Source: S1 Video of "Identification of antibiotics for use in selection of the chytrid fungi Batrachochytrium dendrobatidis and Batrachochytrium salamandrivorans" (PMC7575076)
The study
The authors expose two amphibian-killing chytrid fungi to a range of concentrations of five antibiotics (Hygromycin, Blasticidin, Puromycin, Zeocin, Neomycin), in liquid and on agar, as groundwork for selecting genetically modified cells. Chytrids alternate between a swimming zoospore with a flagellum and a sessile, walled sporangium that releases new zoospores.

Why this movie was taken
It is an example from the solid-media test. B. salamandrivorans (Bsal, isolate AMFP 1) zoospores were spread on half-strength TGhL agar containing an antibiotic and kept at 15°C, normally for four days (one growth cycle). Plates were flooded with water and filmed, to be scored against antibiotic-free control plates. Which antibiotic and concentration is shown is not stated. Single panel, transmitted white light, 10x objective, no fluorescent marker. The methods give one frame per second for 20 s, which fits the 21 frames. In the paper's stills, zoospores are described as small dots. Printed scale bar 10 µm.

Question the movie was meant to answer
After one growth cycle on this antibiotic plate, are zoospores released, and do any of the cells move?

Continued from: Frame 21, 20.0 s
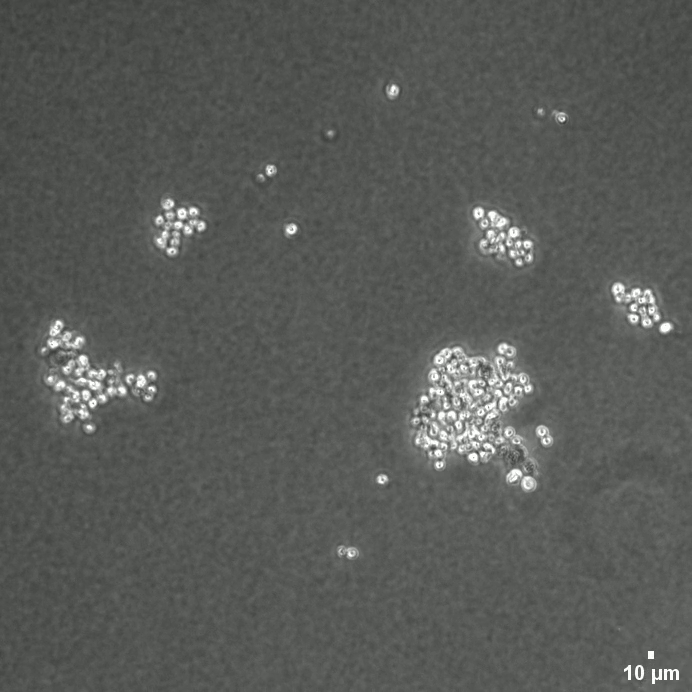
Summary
Bsal completes its cycle when a settled, walled sporangium partitions its cytoplasm into flagellated zoospores and discharges them. Flooding the plate supplies water in which released zoospores can swim. From 0 to 20 s, the clumped and single walled cells kept their positions to within about 1 µm and kept their outlines, consistent with adhesion to the agar or one another. No sporangium visibly discharged, and no swimmer was detected.

Two loose objects moved. A joined pair of cells and a small speck drifted in roughly the same direction, both averaging about 4.5 µm/s by the printed bar over the first 16 s. The pair slowed from about 6 µm/s to a nearly constant 4–5 µm/s, while the speck ranged from under 3 µm/s near 5 s to nearly 8 µm/s at 10 s without matching changes in the pair. The pair left the field between 16 and 19 s, and the speck continued to 20 s after travelling nearly 90 µm. Its nearly straight path and shared heading and mean speed with a non-swimming pair fit passive transport, with the uneven steps perhaps due to changes in height; weak swimming by the speck is not strictly excluded. The cells' viability and stage of arrest, if any, remain unknown.

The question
No zoospore release and no active movement are visible; the only motion is probably drift in the flooding water. The contrast is with the study's movie scored as comparable to the antibiotic-free control, where zoospores crowd the field around large sporangia and many change place every second. The movie answers clearly for abundant swimming zoospores in this field, but only partly for the plate. The matching walled cells at 0 and 20 s show no discharge, while the pair and speck at 0, 5, 9 and 15 s show the drift. Rare or out-of-focus zoospores, release before filming and later release remain possible. The result fits an effective antibiotic, but attributing it to the drug requires the matching control plate, and calling the cells dead requires a viability or regrowth test.

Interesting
First, how far the cells grew depends on a doubtful scale. By the printed bar, single cells are about 17 µm across, which implies growth before any arrest. The 10 µm bar in the companion movie is 2.5 times longer, and if both used the same 10x objective, these cells are only about 7 µm, near the size of newly encysted zoospores, and may have stopped soon after settling. All speeds would shrink by the same factor. I am confident of the mismatch but not of which bar is right. A stage micrometer image and daily imaging with wall and nuclear stains, beside controls, would settle it.

Second, several larger cells have a small, dim partner that stays fixed. In other work, Bsal forms a germ tube through which a mother thallus passes its contents to a daughter in host cells (PMC11856035), so a partner could be a daughter or an emptied parent cyst; it could also be a neighbouring arrested spore. Confidence is low. High-magnification time-lapse with a wall stain would reveal any connecting tube.

Third, dark granular patches lie beside two larger bodies at the biggest clump, and did not visibly change. They could be emptied sporangia, dead cells or maturing ones, implying uneven development or drug response within one clump. I am confident of the patches, not their cause. Live/dead staining, closer imaging for discharge openings, and transfer to drug-free medium would help separate these possibilities.

